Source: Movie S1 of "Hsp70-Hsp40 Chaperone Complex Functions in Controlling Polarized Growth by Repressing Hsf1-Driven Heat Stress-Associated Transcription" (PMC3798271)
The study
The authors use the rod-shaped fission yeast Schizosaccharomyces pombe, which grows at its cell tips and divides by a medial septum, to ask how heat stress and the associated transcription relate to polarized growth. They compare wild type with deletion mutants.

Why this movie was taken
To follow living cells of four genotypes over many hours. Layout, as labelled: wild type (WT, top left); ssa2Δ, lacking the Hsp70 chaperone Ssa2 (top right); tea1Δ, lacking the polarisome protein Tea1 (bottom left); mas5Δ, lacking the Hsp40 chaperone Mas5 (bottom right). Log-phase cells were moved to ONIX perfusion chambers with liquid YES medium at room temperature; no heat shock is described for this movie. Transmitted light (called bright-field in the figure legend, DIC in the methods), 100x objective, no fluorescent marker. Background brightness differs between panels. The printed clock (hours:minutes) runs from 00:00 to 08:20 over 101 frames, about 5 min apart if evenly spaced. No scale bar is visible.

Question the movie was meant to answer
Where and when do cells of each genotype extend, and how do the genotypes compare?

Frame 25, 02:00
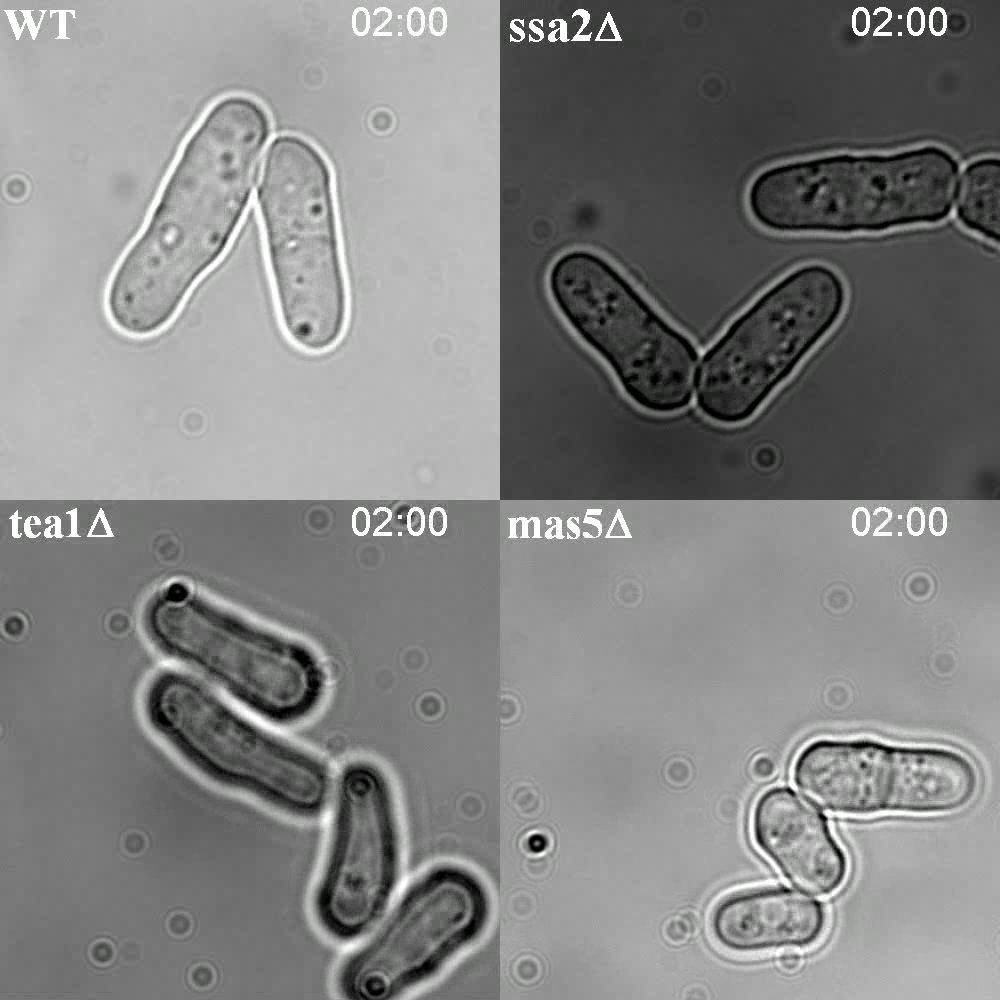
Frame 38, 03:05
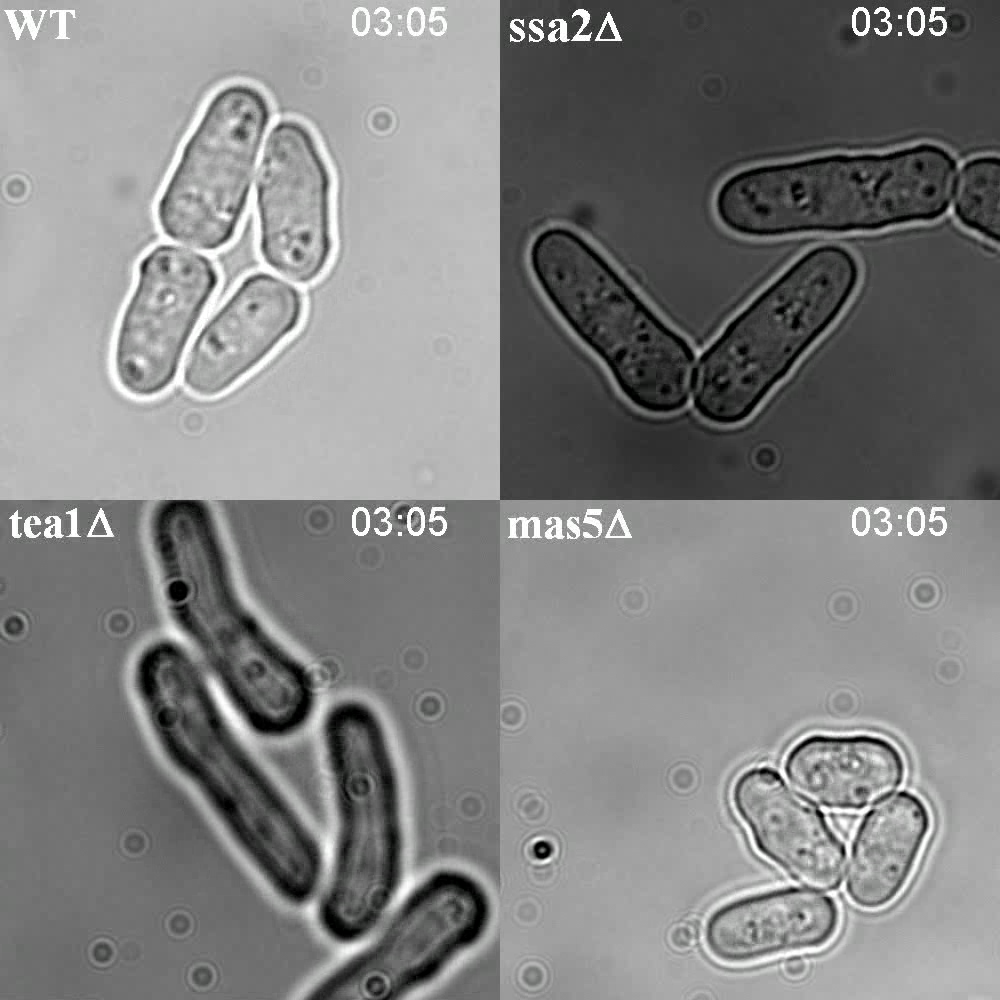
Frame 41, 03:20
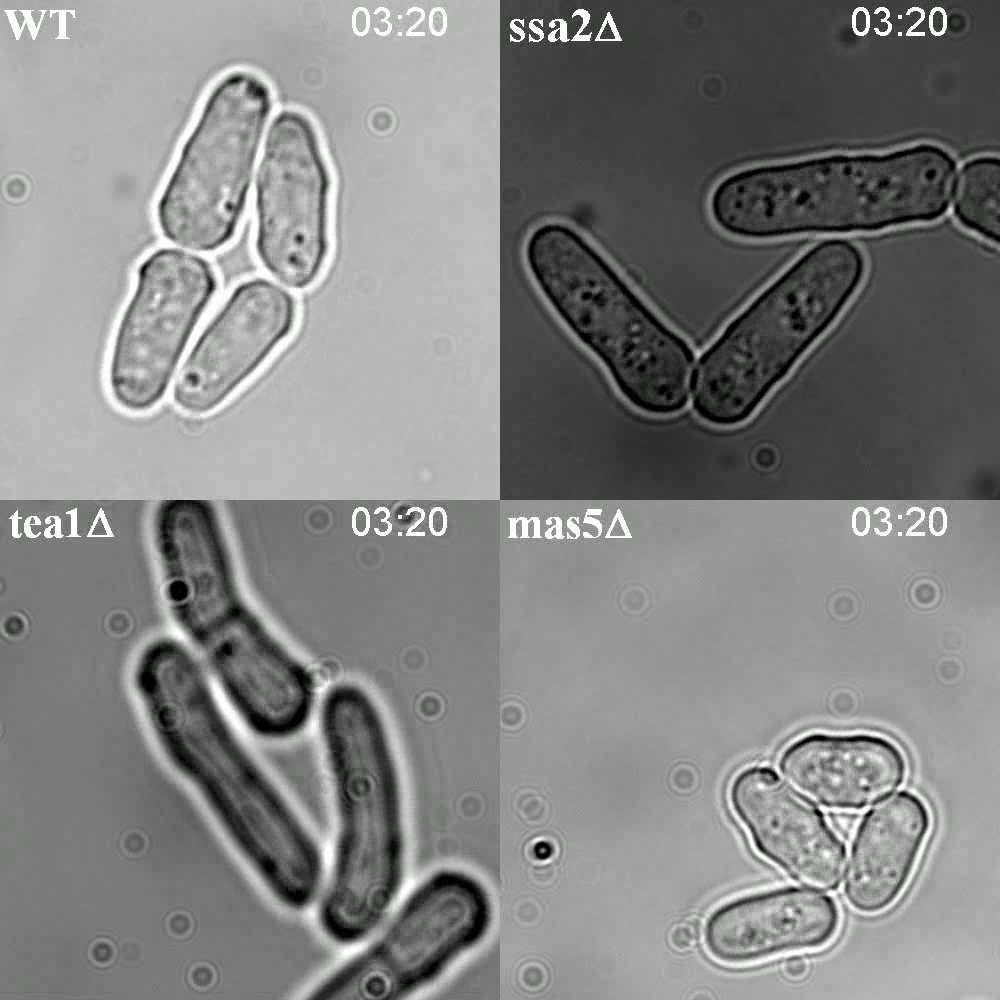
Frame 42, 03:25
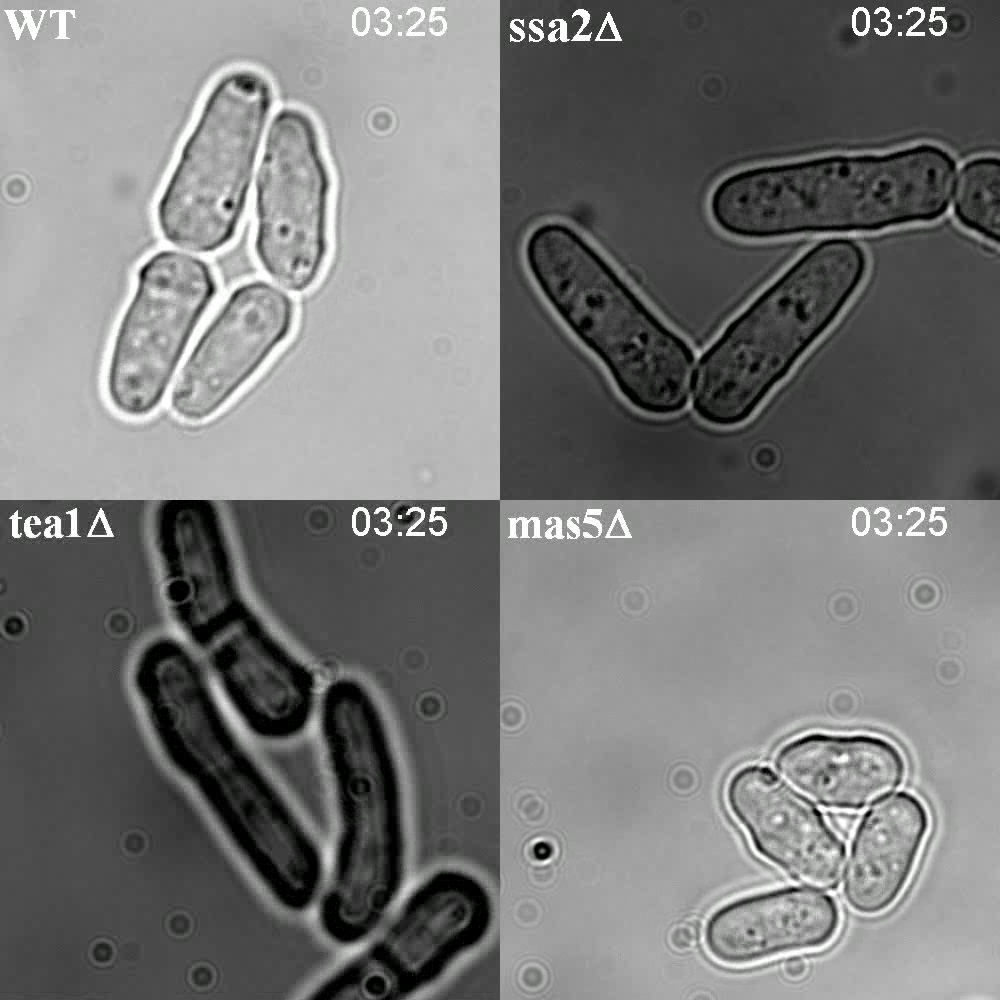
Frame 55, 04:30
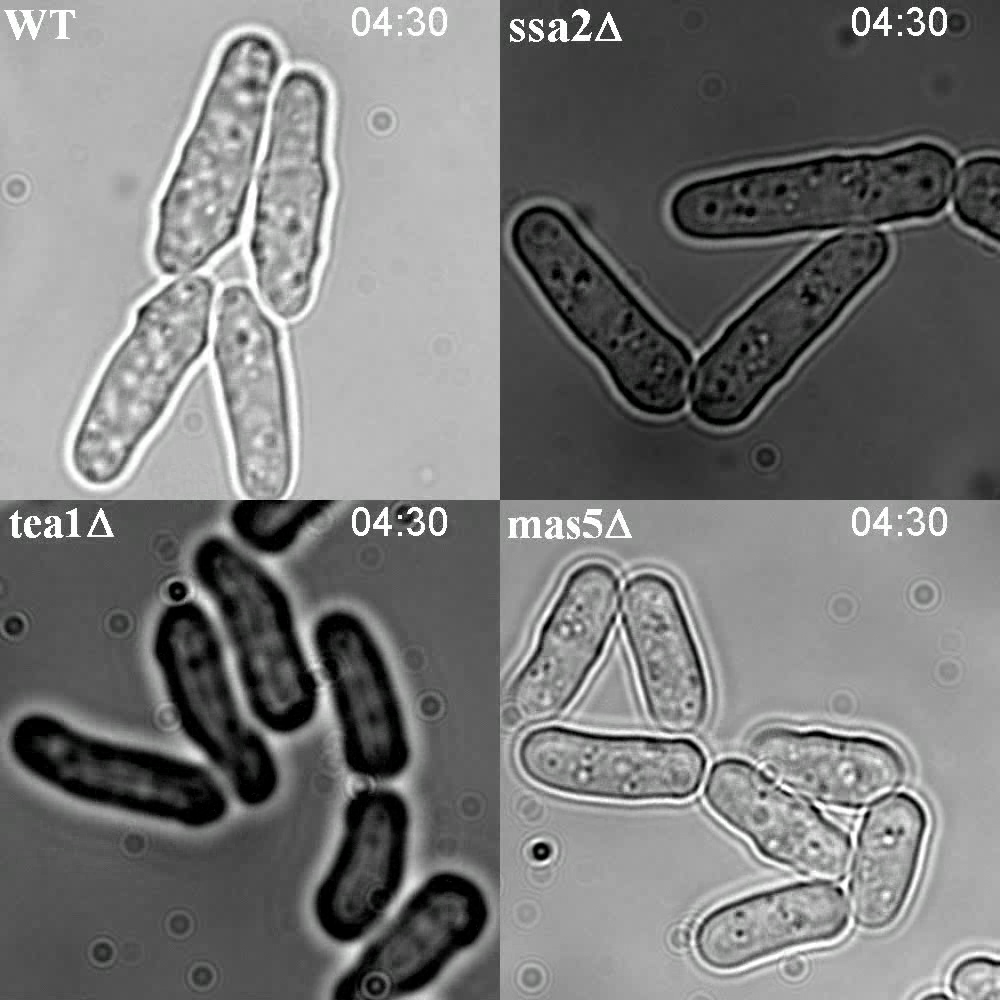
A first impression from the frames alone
One tea1Δ pole appears dormant through three successive cell cycles. Frames: the lower-right pole of the upper daughter at 01:10 hardly advances while the cell extends from its septum-derived end and septates by 03:20. The daughter that inherits this pole shifts somewhat, then extends from its own septum-derived end and septates at 05:30-05:35. The pole-bearing granddaughter again extends upward and septates at 07:50-07:55, its lower pole almost fixed from about 05:35 to 08:05. The notes describe each cycle separately but not as one pole silent for about 7 h. Knowledge: in tea1Δ, an old end with no growth history is reported not to grow. Inference: the inactive state, or absence of a growth cue, may be inherited indefinitely in this lineage. A stationary pole alone is not proof, because cells also shift.

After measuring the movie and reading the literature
Silent tea1Δ yeast tips mostly stay silent
In yeast lacking Tea1, the noted cell end stays almost unextended through three cell cycles, but of four such ends that could be followed one began growing in its third cycle, so the silence is a strong habit already described in print and not a permanent state.

No wall label or polarity marker exists in this movie, so growth is judged from distances between a cell end and visible wall features; cause cannot be tested.

Fission yeast lacking Tea1 are known to grow mostly at one end. The reader saw one tea1Δ end that seemed silent through three cycles and suggested that the inactive state may be inherited indefinitely.

The observation holds for that end. Its lineage is unbroken in the 5-minute frames. Its edge stays within 186-190 px in cycle 2 and 185-191 px in cycle 3. Distances to wall landmarks show no sustained increase: 126-128 px in late cycle 2 and 121-133 px in cycle 3. The same method registers growth at the opposite tip, 82 to 105 px in half an hour. Cycle 1 and early cycle 2 are weaker: the edge moves 29 px in cycle 1 while the cell tilts, and landmark tracking is noisy.

The interpretation goes too far. Four ends in the panel could be followed into a third cycle. Three stayed silent as long as watched, one of them by edge position only and with its third cycle unfinished. The fourth, the upper end of the left-hand lineage, went against the reading. It was born at a septum at 01:00 and stayed silent through two cycles while the other tip grew. In its third cycle it extended: the widest ring of the wall moved from 59 to 97 px away from it, and two wall kinks receded from it together while keeping roughly their spacing. One of two templates disagreed, but the traced outline favours growth at both ends. So silence lasted in 3 of 4 ends, and 'indefinitely' is not supported.

The best explanation is the published tea1Δ rule working as a strong bias. PMC13741952 says that a tea1Δ old end without growth history fails and the cell grows from its new end; PMC3475658 reports the matching split between sisters. Repeating the rule at each division keeps a silent end silent, without any special heritable mark. PMC4161360 already followed labelled tea1Δ wall for three generations.

The source paper calls tea1Δ constitutively monopolar and rarely bipolar, and shows a one-cycle kymograph with a flat end (Fig. 5C; also Fig. S5R). I found no multi-cycle trace of one end there. What is left as new is small: a three-cycle follow-up of four ends, and one late waking, a single unlabelled event. I put the known-rule explanation at about 0.85.

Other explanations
(1) The pole is stuck and really grows while the body slides. FOR: neighbours touch it. AGAINST: P1 cycle-3 landmark distance has no sustained rise (121-133 px) and late cycle 2 is flat. About 0.04.
(2) Some pole growth in cycle 1. FOR: P1 edge moves 29 px and P4 edge about 17 px in cycle 1, and P1 landmarks are noisy. AGAINST: P1 landmark distance does not rise; cells tilt. About 0.1.
(3) Lineage error at 03:35-04:30. AGAINST: continuous in 5-min frames. Below 0.02.
(4) Focus change f22-61 fixes the edge artificially. AGAINST: same edge across refocus (187, 186, 189 at f60, 62, 63). Below 0.03.
(5) A permanent inherited off-state. AGAINST: P2 woke. About 0.03.
(6) P2's waking is a landmark error. FOR: one template (lower bump) disagreed, 70 -> 68 px, f80-90, having slid along smooth wall. AGAINST: upper-bump template 67 -> 98 px (f80-89; 87 at f90 after a slip), widest ring and two kinks agree. About 0.1.

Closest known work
Nearest: PMC13741952 (passages opened): in tea1Δ the old end of daughters with no growth history fails and growth occurs only at the new end (citing Niccoli 2003); active Ras1 absent from tea1Δ non-growing ends. Same rule. Left over: the three-cycle follow-up of single poles and one exception.
PMC3475658 (passages opened): tea1Δ divisions commonly give one daughter failing at its new end and one at its old end; fic1Δ new ends that failed in one cycle grew as old ends in the next. Same pattern per division; waking shown in another mutant.
PMC4161360 (passages opened): Qdot-labelled wall followed in tea1Δ for three generations; large wall fragments stay intact for at least two, and 18% of tea1Δ granddaughters keep at least 45% of the grandmother's wall against 3% in mal3Δ. Scores curvature and wall retention, not pole silence.
PMC11602027 (passages opened): in tea1Δ rgf1Δ the daughter inheriting the non-growing end often cannot activate it and branches.
PMC6080602 (opened): general background only.
Niccoli 2003, Kim 2003, Huisman & Brunner 2011: known only through citing papers, not read.

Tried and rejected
My first version counted 3 of 3 silent poles; it had left out lineage 2's upper pole, which woke, so the count is now 3 of 4. Registration failed once on software, redone. P1 cycle-1 and early cycle-2 templates were noisy. For P2 in cycle 3 the lower-bump template disagreed with the upper one, so the wall outline was traced, which supported growth; its traces jump to the neighbour after about f87 on one side, and only the free side is used there. The WT upper-pole trace failed. Isolated P3 edge jumps (146-150 px at f62, 78, 86; 128 at f17) and f100-101 readings are treated as wrong-edge detections. Huisman & Brunner was not found in two searches.

